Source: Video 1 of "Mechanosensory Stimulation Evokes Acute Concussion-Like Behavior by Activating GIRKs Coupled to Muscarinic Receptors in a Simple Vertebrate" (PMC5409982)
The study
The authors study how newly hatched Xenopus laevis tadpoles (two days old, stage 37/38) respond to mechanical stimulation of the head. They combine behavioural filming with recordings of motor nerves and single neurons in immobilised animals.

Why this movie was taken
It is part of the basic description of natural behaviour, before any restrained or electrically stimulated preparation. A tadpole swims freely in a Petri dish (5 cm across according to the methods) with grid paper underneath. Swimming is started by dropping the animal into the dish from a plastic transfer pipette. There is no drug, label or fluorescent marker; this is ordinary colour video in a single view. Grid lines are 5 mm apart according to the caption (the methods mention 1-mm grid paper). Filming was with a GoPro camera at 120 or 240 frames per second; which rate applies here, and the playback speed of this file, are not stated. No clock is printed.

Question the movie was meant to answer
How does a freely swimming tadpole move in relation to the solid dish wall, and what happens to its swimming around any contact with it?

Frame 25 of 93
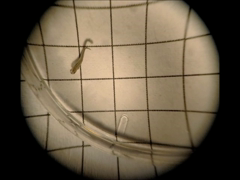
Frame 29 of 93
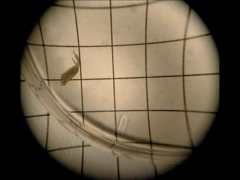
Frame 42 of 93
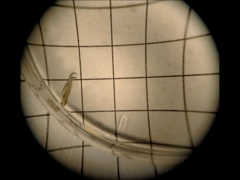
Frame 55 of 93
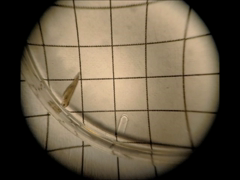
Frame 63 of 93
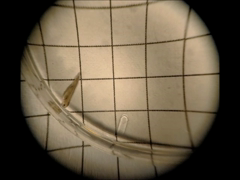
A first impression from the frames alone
Bending outlasts probable head contact, so the stop comes with a lag of about one to two tail reversals. Seen: the snout is at or within a fraction of a millimetre of the wall by about frame 37. The body still changes its bend between frames 35, 37 and 40, a tail curl persists at frames 40-43, it unwinds by about frame 45, and the body then stays straight to frame 64. Established: pressure on the head can excite trigeminal neurons, which recruit GABAergic reticulospinal neurons that inhibit the swimming circuit. Inference: the animal's own repeated thrusts may have to build up pressure before inhibition breaks the rhythm, or inhibition may arrive at once while the last wave runs out passively. Refraction hides first contact, and a spontaneous end to the bout cannot be excluded.

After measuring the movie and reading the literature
Tadpole's tail keeps beating briefly after hitting wall
When a hatchling frog tadpole runs head-first into the dish wall, its body keeps bending for a short time afterwards, and the source paper already measured this as about a third of a second and five further bumps before swimming stops.

A two-day-old tadpole swims into the wall of its dish and its body goes on bending after its snout arrives. That much is real, in 2 of 2 encounters in this file. A complete stop follows in only 1 of 2. The cause could not be tested in either movie.

In the first encounter the snout is at the wall line by about frames 34-37, then slides some 1.5 mm along it while the trunk changes its bend and the tail stays curled. The body is almost straight at 45. Image change in the tail region falls from about 12 to background level by about 53. In the second, the bend changes between frames 81, 84 and 88 and relaxes by 91-93. Surface ripples defeat the measurement there, and the file ends with the animal still shifting, its snout about 1 mm back from its earlier place.

The size of the lag, 'one to two tail reversals', does not stand. Most frames are near-copies of their neighbours, leaving three or four distinct images in the lag. If the animal swam at the paper's usual 36 mm/s, these are about 38 ms apart, close to half a tail cycle, so beats are aliased. The lag would be about 0.17-0.20 s, or 0.11-0.31 s over the plotted speeds, the lower end of the paper's values.

The paper reports the behaviour in its first result, citing this movie: swimming carries on for 0.33 s (0.21-0.63 s) with 5.4 further bumps, in 18 trials from six tadpoles. Figure 1A plots the times. The Methods state that every tail flap drives the head against the wall again.

Of the reader's explanations, build-up from repeated thrusts has support in the paper: more stimuli stop swimming sooner and give larger inhibition. Two facts go against it as a full account. A single tap in Video 2 stops swimming within one or two images, and the slow current starts near 343 ms, late for the quickest stops. The named GABAergic circuit is not essential to the electrically evoked response, which instead needs M2 muscarinic receptors. No drug was tested on the natural clash, where mucus attachment may help, as the authors say. Passive run-out plausibly explains the last straightening, as in a published model.

The finding is correct in outline, undercounted, and already published by the movie's own authors. Nothing is left as new.

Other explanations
1. Cement gland or mucus attachment with fast GABAergic inhibition. For: authors say loss of upright posture may let mucus stick and explain quicker stops at the wall; models stop swimming this way. Against: SR95531 leaves the electrically evoked response intact, though the natural clash was not tested; in the second encounter the snout lies about 1 mm back from its earlier place by 93, which argues against tight fixing, not against a stretchy mucus strand. 0.25 as main cause.
2. Immediate inhibition with passive run-out. For: straightening from 42 to 50 fades while the head is nearly still; a virtual tadpole's tail moves by inertia after wall contact; Video 2 stops within one or two images of a tap. Against: five further bumps over 0.33 s in the paper; snout advances about 1.5 mm after 34. 0.15 as the whole explanation, likely for the last one or two images.
3. Spontaneous end of the bout. For: only one completed stop in this file. Against: the paper's 18 trials all stopped within 0.21-0.63 s of the clash. 0.03.
4. Contact only at the last bend. For: refraction, no side view. Against: from 37 to 45 the snout slides along the wall line. 0.1.

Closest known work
Nearest: PMC5409982 (source; passages read, all eight figures viewed): same movie, same lag, measured over 18 trials; it gives about five bumps, not one or two reversals. Nothing is left as new.
PMC8699619 (passages read): model tadpole meets the tank wall, attaches, tail moves by inertia; same sequence, but simulated and by the GABAergic route.
PMC5669369 (passages read): tadpoles stop on bumping the side of a dish, modelled by the press-head pathway; no lag found in the passages read.
PMC6757637 (Perrins et al. 2002): tried, not open; known only through citations, for pressure-sensitive trigeminal input to GABAergic reticulospinal neurons.

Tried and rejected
Counting half-cycles: rejected, about 3-4 distinct images span the lag. Absolute lag: no clock, so only a speed-based estimate. Automatic snout tracking: jumped to the wall edge at 53, 59 and 63 and stopped short at 29. Measuring the second encounter by image change: failed, ripples swamp it; my earlier statement that both encounters end in a stop is withdrawn. Video 2 as a control: the measure clearly detects swimming and its end, but a pinned, tapped animal cannot show whether a wall lag is absent. Post-stop twitching in the first encounter: none above background after 53. Spontaneous stops in open water: no movie shows one.

